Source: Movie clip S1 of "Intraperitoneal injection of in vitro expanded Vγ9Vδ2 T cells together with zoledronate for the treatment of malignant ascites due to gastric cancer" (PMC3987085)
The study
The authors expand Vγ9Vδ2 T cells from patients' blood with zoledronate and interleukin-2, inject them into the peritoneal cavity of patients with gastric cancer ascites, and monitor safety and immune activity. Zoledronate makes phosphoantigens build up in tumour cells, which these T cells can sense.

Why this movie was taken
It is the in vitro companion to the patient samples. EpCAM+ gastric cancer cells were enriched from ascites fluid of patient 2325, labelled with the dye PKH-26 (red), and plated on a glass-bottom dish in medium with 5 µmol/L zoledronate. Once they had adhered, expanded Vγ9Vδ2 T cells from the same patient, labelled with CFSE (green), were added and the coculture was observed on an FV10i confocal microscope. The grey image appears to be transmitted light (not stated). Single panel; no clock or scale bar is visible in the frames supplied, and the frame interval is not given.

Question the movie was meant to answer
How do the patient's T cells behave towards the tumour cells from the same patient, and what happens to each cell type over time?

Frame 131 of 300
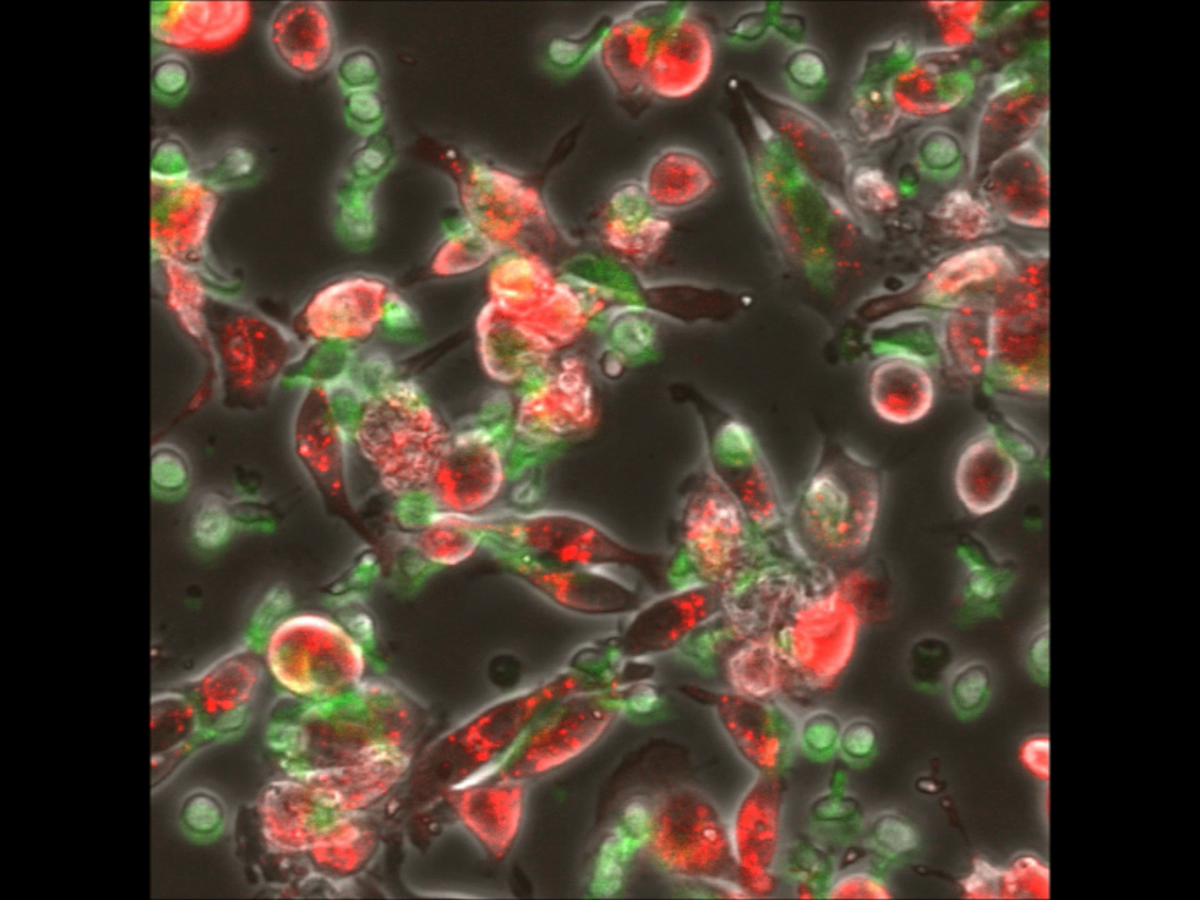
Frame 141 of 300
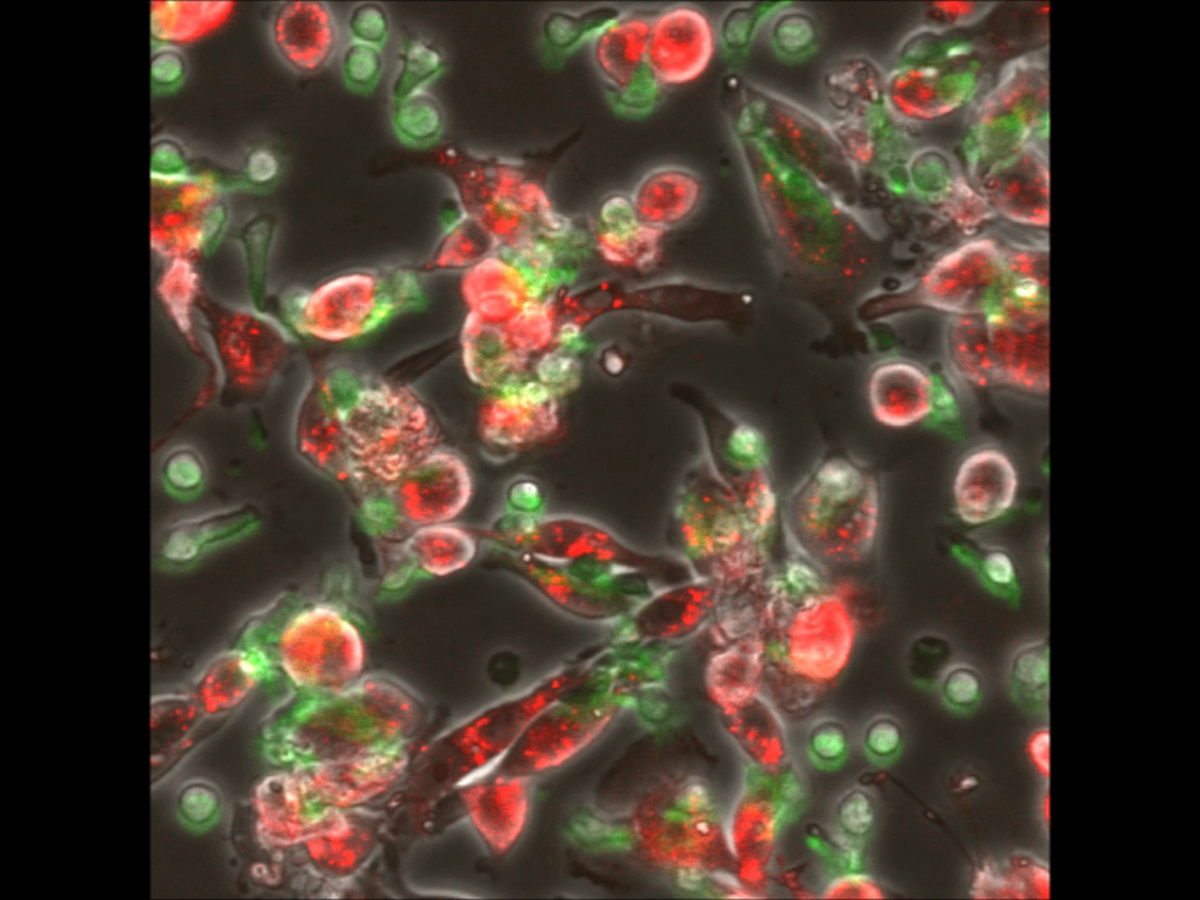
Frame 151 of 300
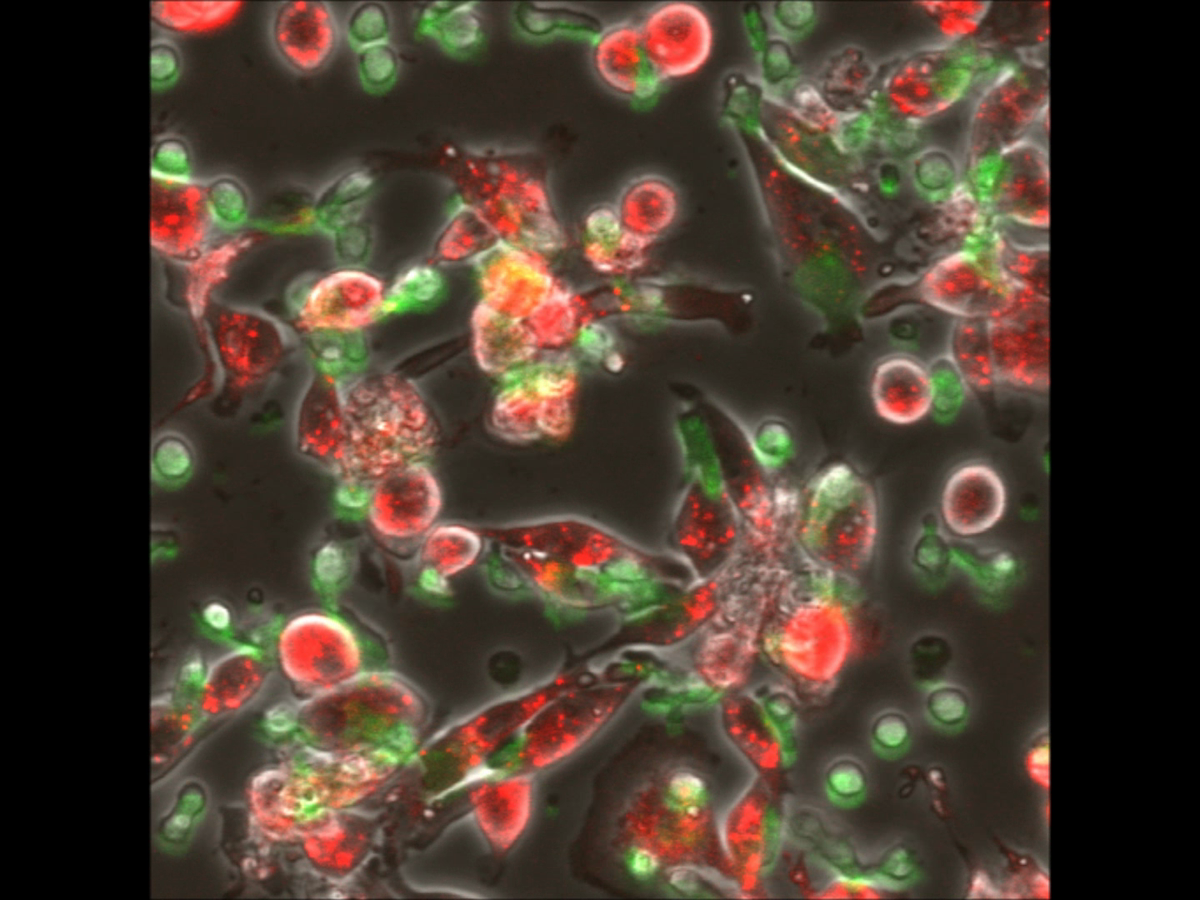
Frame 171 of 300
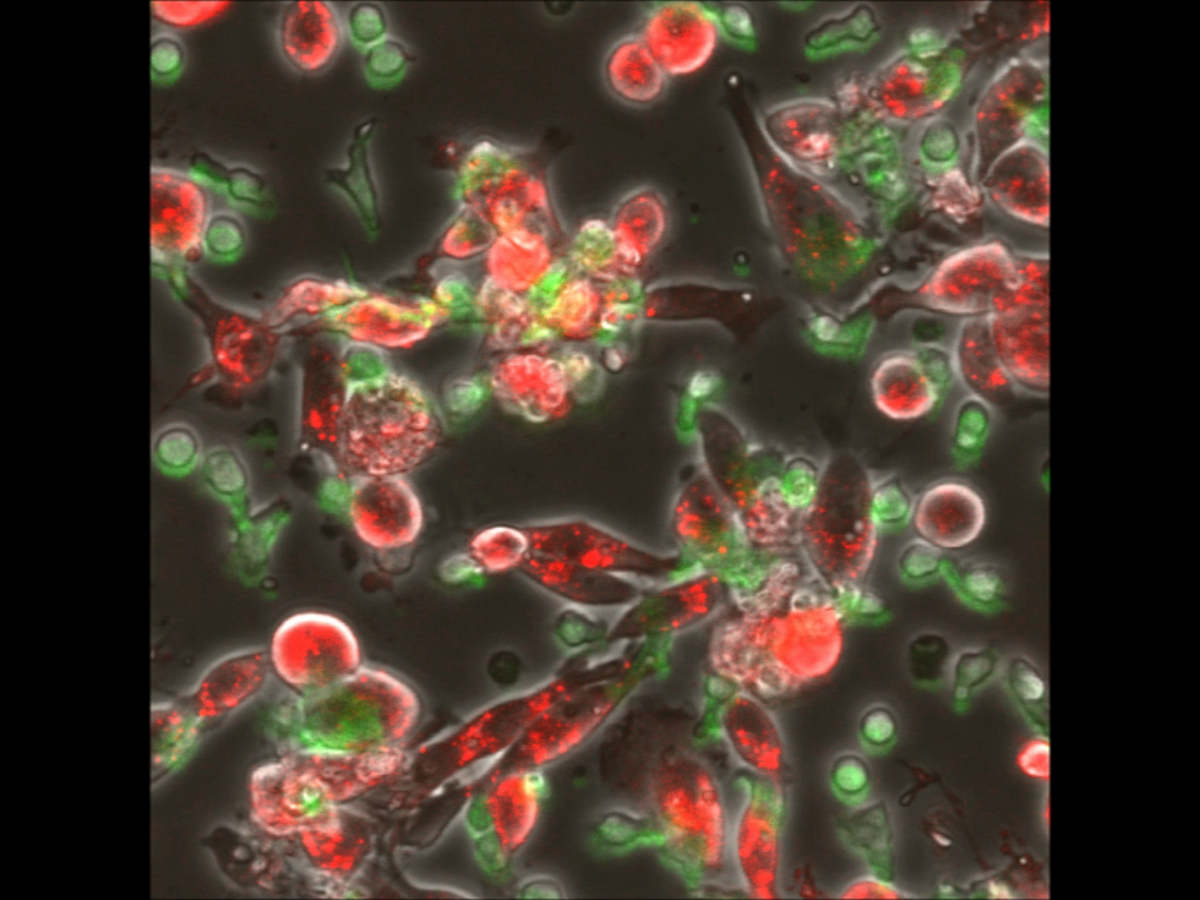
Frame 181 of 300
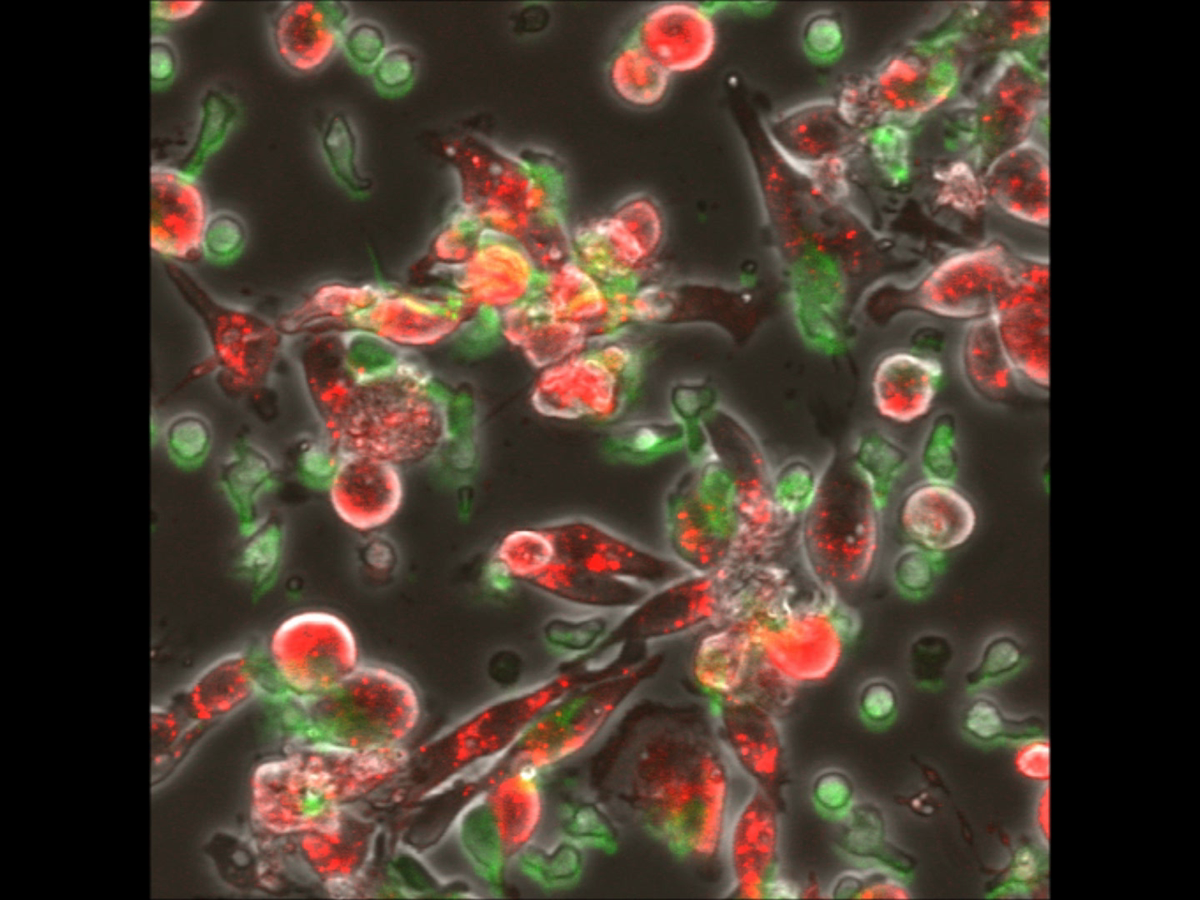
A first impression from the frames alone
CFSE signal stays within one living-looking tumour cell outline while free T cells keep moving. Seen: from about frame 117, broad CFSE signal lies inside this cell's outline. It is still there at 141, 181, 221, 241, 271 and 292, shifting within the body, while the cell keeps its process and PKH-26 puncta. T cells elsewhere change shape and place between recorded moments. Known: lymphocytes can crawl beneath or into other cells, and labelled material can pass between cells in contact. Inference: one trapped or internalised T cell, a succession of T cells beneath the cell, or uptake of CFSE-labelled material. The diffuse look fits an out-of-focus T cell beneath it best, but the duration is unusual.

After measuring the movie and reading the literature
T cells overlap, then crowd, one living tumour cell
Green immune cells repeatedly slide under or over one flat, living-looking cancer cell and later crowd there; nothing in this single-plane movie requires an immune cell trapped inside it or dye leaking into it.

What cannot be tested comes first: with one optical plane, coarse time sampling and a single movie, nobody can say from this file whether a T cell is below, above or inside the tumour cell, or follow one T cell from image to image.

The reader saw CFSE, the T-cell dye, staying within one living-looking tumour cell. Green does overlap that cell at 19 of 19 time points, but the 300 frames contain only 30 distinct images. T cells already overlap its lower edge at 81-111. No pixel of the cell is green at all 19 points, so no single fixed object explains the signal.

Two phases differ. From 111 to 201 the green shifts widely: a long T cell lies along the body at 131-141, a patch sits at the base at 151, and at 161, 181 and 191 a patch visibly crosses the base. This shows movement across the outline, although one T cell leaving and returning would look the same as several. From 211 to 291 two or more domains coexist, and green rises to 8.8 round-T-cell equivalents while field-wide green falls slightly. Equivalents are not counts. Here the evidence speaks against fast turnover: 2,201 pixels are green at all nine points, so some T cells may have stayed, and one among them could have been taken in.

Widespread dye transfer is unlikely: in 9 of 19 images the upper body is at glass level, including 241, where the signal looks most diffuse. Slight transfer, or transfer hidden under the late crowd, is not excluded.

Five other spread or spindle cells were checked by eye. Green overlaps 5 of 5 at least once, one of them in most sampled images, but none shows the same build-up. Overlap is therefore ordinary in this culture.

The best account is T cells flattening against the outside of the tumour cell, probably between it and the glass. The position is inferred from likeness to T cells below endothelium, which are flat, broad and lack dark rims (PMC5810271). Bright relief at 121 and 191 speaks against it for those moments. Green is offset about 12 px from phase in rounded T cells, so exact edges are uncertain.

The paper reports contact and killing only; Figure 4D(b) shows image 161 with this cell, unremarked. Multiple T-cell contacts with a tumour cell that can survive them are known (PMC8410835). What remains is a crowd on 1 of 6 cells, chosen because it was green, with unknown cause and fate.

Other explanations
One T cell trapped or internalised throughout (about 4%): for, green at 19 of 19 points. Against, 0 pixels green throughout, patches cross the base, and at least two domains coexist late.
An internalised T cell among the late crowd, 211-291 (about 10%): for, a core green at 9 of 9 points and late overlap of 0.73-0.77. Against, no round enclosed cell or vacuole ring seen; not excluded in one plane.
CFSE transfer or uptake of labelled material as main source (about 4%): for, diffuse look at 241. Against, upper body at glass level in 9 of 19 images, including 241, and cell-sized patches with edges. Slight transfer below detection, or at late covered points, is not excluded.
Mainly on top rather than below (about 30%): bright relief at 121 and 191; one plane cannot decide.
Out-of-focus haze (about 5%): fine edges and folds speak against it.
File artefact (under 2%): held images exaggerate continuity; channel offset shifts edges only.

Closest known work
Nearest opened: PMC5810271 (passages). T cells under endothelium crawl flattened, with larger area, slower, without the dark edge relief seen on top. Same appearance; differs in cell type and in proving position by interference reflection.
PMC8410835 (opened, passages): tumour cells take serial or simultaneous contacts from several CTLs and can survive sublethal hits; over 90% of B16F10 kills followed 2-9 encounters. Same multi-T-cell contact; differs in murine CTLs and no position beneath.
PMC3824662 (opened, passages): killer cells enter tumour cells in vacuoles and die; no vacuole seen here.
PMC7669268 (abstract only): CTL swarming by CCL3/CCL4; no chemokine evidence here.
PMC5321563 (abstract only): lymphocytes crawl within liver endothelial cells, shown by electron microscopy.
Left as new: only the cell pairing (patient γδ T cells, autologous gastric cancer cell) and a crowd on 1 of 6 cells looked at.

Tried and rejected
Needed but impossible: z-sections or membrane marker (below, above or inside), finer time sampling (identity), replicate movies, later fate. Automatic picking of free round T cells gave 3 objects, some clipped; replaced by 7 hand-picked measurements, one inflated by a neighbour, median used. The first dye check excluded pixels above the green threshold and was partly circular; repeated without threshold. Equivalents at 241 and 261 first used contaminated background (33, 37); corrected. Some large outside fractions in a check included neighbouring T cells joined at threshold; a local measure replaced them, though at 171 it still includes a separate T cell below the base. The refractile dot cannot test registration. T cells at 271-291 could not be counted. Searches cover open papers by title and abstract only.

